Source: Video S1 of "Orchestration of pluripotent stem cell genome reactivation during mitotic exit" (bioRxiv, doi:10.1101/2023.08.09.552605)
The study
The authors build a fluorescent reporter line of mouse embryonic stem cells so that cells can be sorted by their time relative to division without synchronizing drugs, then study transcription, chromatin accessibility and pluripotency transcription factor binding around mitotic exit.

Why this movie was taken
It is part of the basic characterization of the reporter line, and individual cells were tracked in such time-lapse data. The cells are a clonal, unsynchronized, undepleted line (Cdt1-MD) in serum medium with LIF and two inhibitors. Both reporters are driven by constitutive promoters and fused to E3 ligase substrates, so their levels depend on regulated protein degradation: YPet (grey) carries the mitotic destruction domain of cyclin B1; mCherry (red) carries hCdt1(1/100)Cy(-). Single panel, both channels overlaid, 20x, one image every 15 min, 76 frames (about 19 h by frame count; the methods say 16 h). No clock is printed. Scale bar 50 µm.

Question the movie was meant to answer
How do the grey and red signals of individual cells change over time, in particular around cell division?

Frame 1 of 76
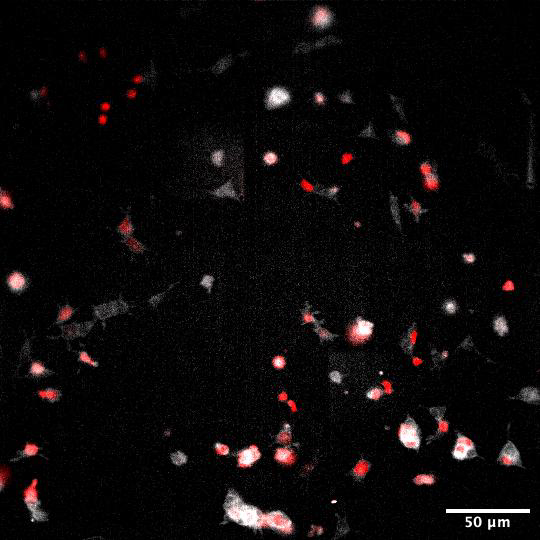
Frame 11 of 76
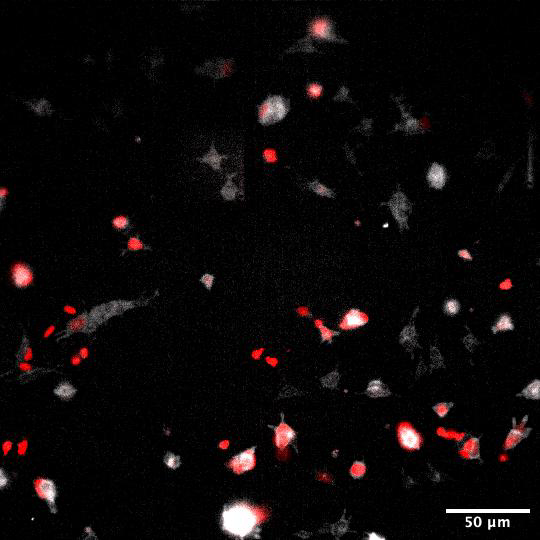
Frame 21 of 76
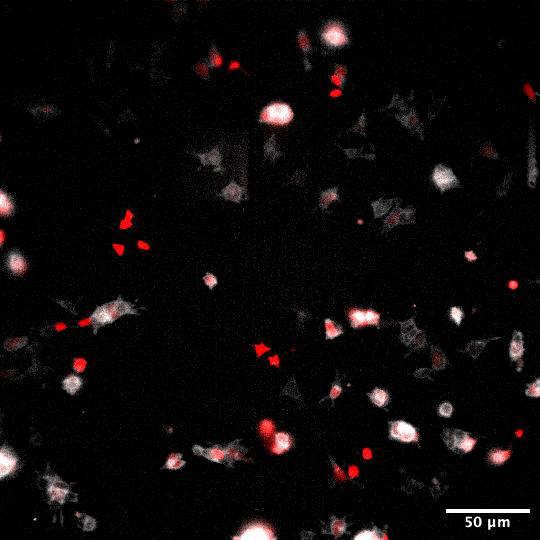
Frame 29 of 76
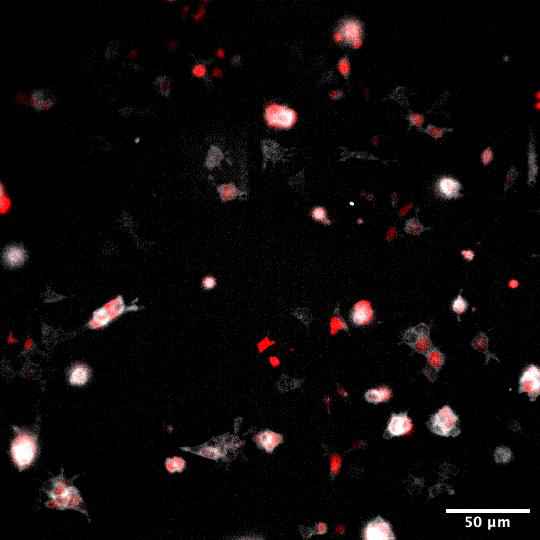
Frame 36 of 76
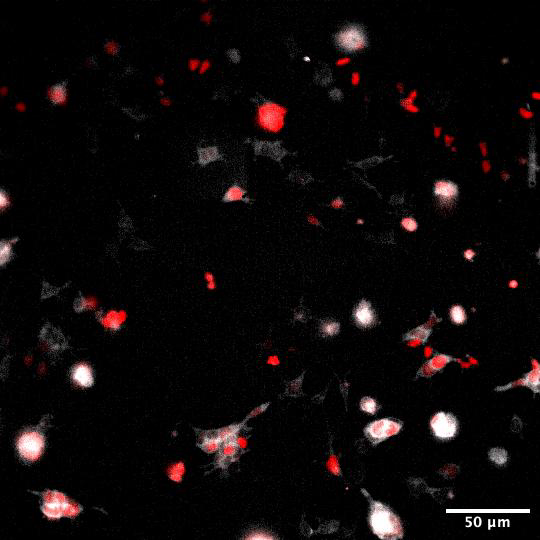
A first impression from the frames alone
A spread, motile cell stays Cdt1-only and seems to accumulate Cdt1 for many hours while newborn neighbours beside it switch Cdt1 off. Seen: a dim elongated Cdt1-bearing cell with little YPet-MD appears to be present from the first frames. It becomes bright in Cdt1 by about frame 24, extends thin processes around frame 35, moves to the bright clump and stays Cdt1-rich until it merges near frame 52. Two newborn Cdt1-only cells beside it at frames 20-26 lose Cdt1 by about 28, so the elongated cell's failure to do so is not a local imaging effect. Inference: this looks like a living G0/G1-like cell, unlike the compact immobile central sister. Candidates are an exit from the fast pluripotent cycle, early differentiation, or a p53/p21 arrest that is compatible with migration. Identity could have been swapped at frames 20-22, when three cells lie close together.

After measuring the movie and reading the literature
Migrating stem cell reddens twelve hours without dividing
One spread, moving mouse stem cell steadily gained the red cell-cycle marker for about twelve hours without being seen to divide, whereas most other cells that began to redden in the same movie divided within about two to six hours, so it looks like a very slow or stalled cell, but whether it is resting, differentiating or stuck late in its cycle cannot be told.

What cannot be tested comes first: there is no DNA, EdU or p21 stain, the cell's birth lies before frame 1, and its fate after frame 51 is lost in a clump. This is one cell in one compressed, display-scaled movie.

In this line the red Cdt1 fragment is destroyed during DNA replication, and newborn cells lose it within about two hours. The first reader noticed an elongated, moving cell that did the reverse and called it G0/G1-like.

The observation holds. The cell can be followed from frame 1 to 51 without a swap. Integrated red rises from 2,218 to 42,907 units, nearly straight to frame 42 (r=0.99), although red clips later. The rise covers at least 44 frames from 10% of its final value and the whole 50 frames it was watched. Both newborn cells beside it go dark on schedule. Grey is low, but not zero, and may rise about 1.5-fold.

Does this mean G0/G1? I first compared it with cells traced back from division, which is circular. I then picked reddening, grey-low nuclei by a rule blind to their fate. Of 23 others viewed, 17 clearly divided, 3 probably did and 3 are unresolved. The 17 took about 7 to 25 frames. Among the 7 with least grey, 6 divided and 1 is unresolved; several were elongated while reddening. So the colour pattern and the shape, on which the G0/G1 reading rests, usually precede mitosis here, in line with Cdt1 returning in late S and G2.

The same survey also shows what is odd: this cell reddened for at least twice as long as the slowest of those 17 without a visible division. Cell C, outside the rule, took at least 28 frames. That counts against an ordinary G2. Its nucleus reached the size of a pre-mitotic neighbour before touching the clump, but area is a poor guide in a flat cell.

Seen: a long, steady rise without division. Inferred: a slow or stalled late-cycle cell (about 50%), a long G1, quiescent or differentiating state (about 30%), a late but normal division (about 10%), or exit from G2 without mitosis (about 8%). Longer G1 under ERK block and spontaneous quiescence in 2i are published, as is G2 exit after DNA damage. The source paper reports no such cell. What remains new is only the duration in one cell. The decisive test is DNA content, EdU and p21 in red-high, grey-low cells tracked to their fate.

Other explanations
1. Long G1/G0-like state, including early differentiation or 2i quiescence (about 30%). For: it alone fails to divide on time (1 of 24 viewed); low YPet; elongated, migrating; 2i ESCs have longer G1 and spontaneous quiescence is known. Against: low red at the start, when newborn cells are bright; growing nucleus; in this line red marks only the first ~2 h of G1. Birth was not seen, so a cell born with little red, or one that restarted from G1, is not excluded. Elongated shape is no evidence by itself: cell T and survey cells 7 and 11 were elongated and divided.
2. Normal but late division after frame 51, in a slow or low-expressing cell (about 10%). For: large variation between cells; fate after 51 unseen. Against: at least twice the longest survey time.
3. Exit from G2 without mitosis through APC/C-Cdh1 (about 8%). For: high red, low YPet, large nucleus. Against: no fall of YPet recorded, if anything a slow rise.
4. Artefact (about 2%). Swap excluded to frame 51. Focus would not give a smooth rise of integrated red with nearly unchanged YPet; bleaching would lower it; clipping hides further rise; clump spill affects only frames 43 on.

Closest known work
All opened by keyword passages only, not read in full.
Nearest: PMC7473519: Cdt1 re-accumulates from late S and reaches G1-like levels in G2. Same: explains reddening before mitosis. Differs: human cells, no stalled cell. What is left as new is only the duration in one ESC.
PMC5658514: 2i ESCs, and serum ESCs with ERK blocked, have a longer G1 under FUCCI; reporter grows with time in phase. Differs: populations, classical FUCCI.
PMC10897426: spontaneous quiescent naive ESCs in 2i/LIF. Differs: no Cdt1 reporter or migration in the passages read.
PMC5418196: DNA-damaged G2 cells degrade cyclin B1 via APC/C-Cdh1 and exit. Differs: RPE cells, induced damage.
PMC4320234: Fucci2 mouse ESCs, 16 h cycle, cycle change and larger cells on differentiation. Differs: other probe, induced.
PMC6541595: FUCCI mESC lineages every 15 min; no matching cell in the passages read.
PMC3083515: Emi1 loss in embryonal carcinoma cells lowers cyclin B1 and gives giant nuclei. Differs: knockdown, fixed cells.

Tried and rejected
Swap at frames 20-22: rejected. Comparators A, C, R, R2, T were chosen because they divide, so "5 of 5 divided" is not evidence and was replaced by the forward survey. In that survey 5 of 29 selected segments were not viewed, division was judged by my eye on strips, and unresolved cases are kept as such. Trackers: one jumped to a daughter; comparators A2, C and R first lost position and C and R were reseeded; A2 dropped. A' not used (contaminated baseline). TL near 125,100 dropped, identities mix. Earlier linking of all Cdt1-only nuclei (397 segments, 95th percentile 10 frames) breaks tracks often, so not lifetimes. Division of this cell at frames 52-66: unresolved. My earlier statement that YPet was flat was too strong and is narrowed.

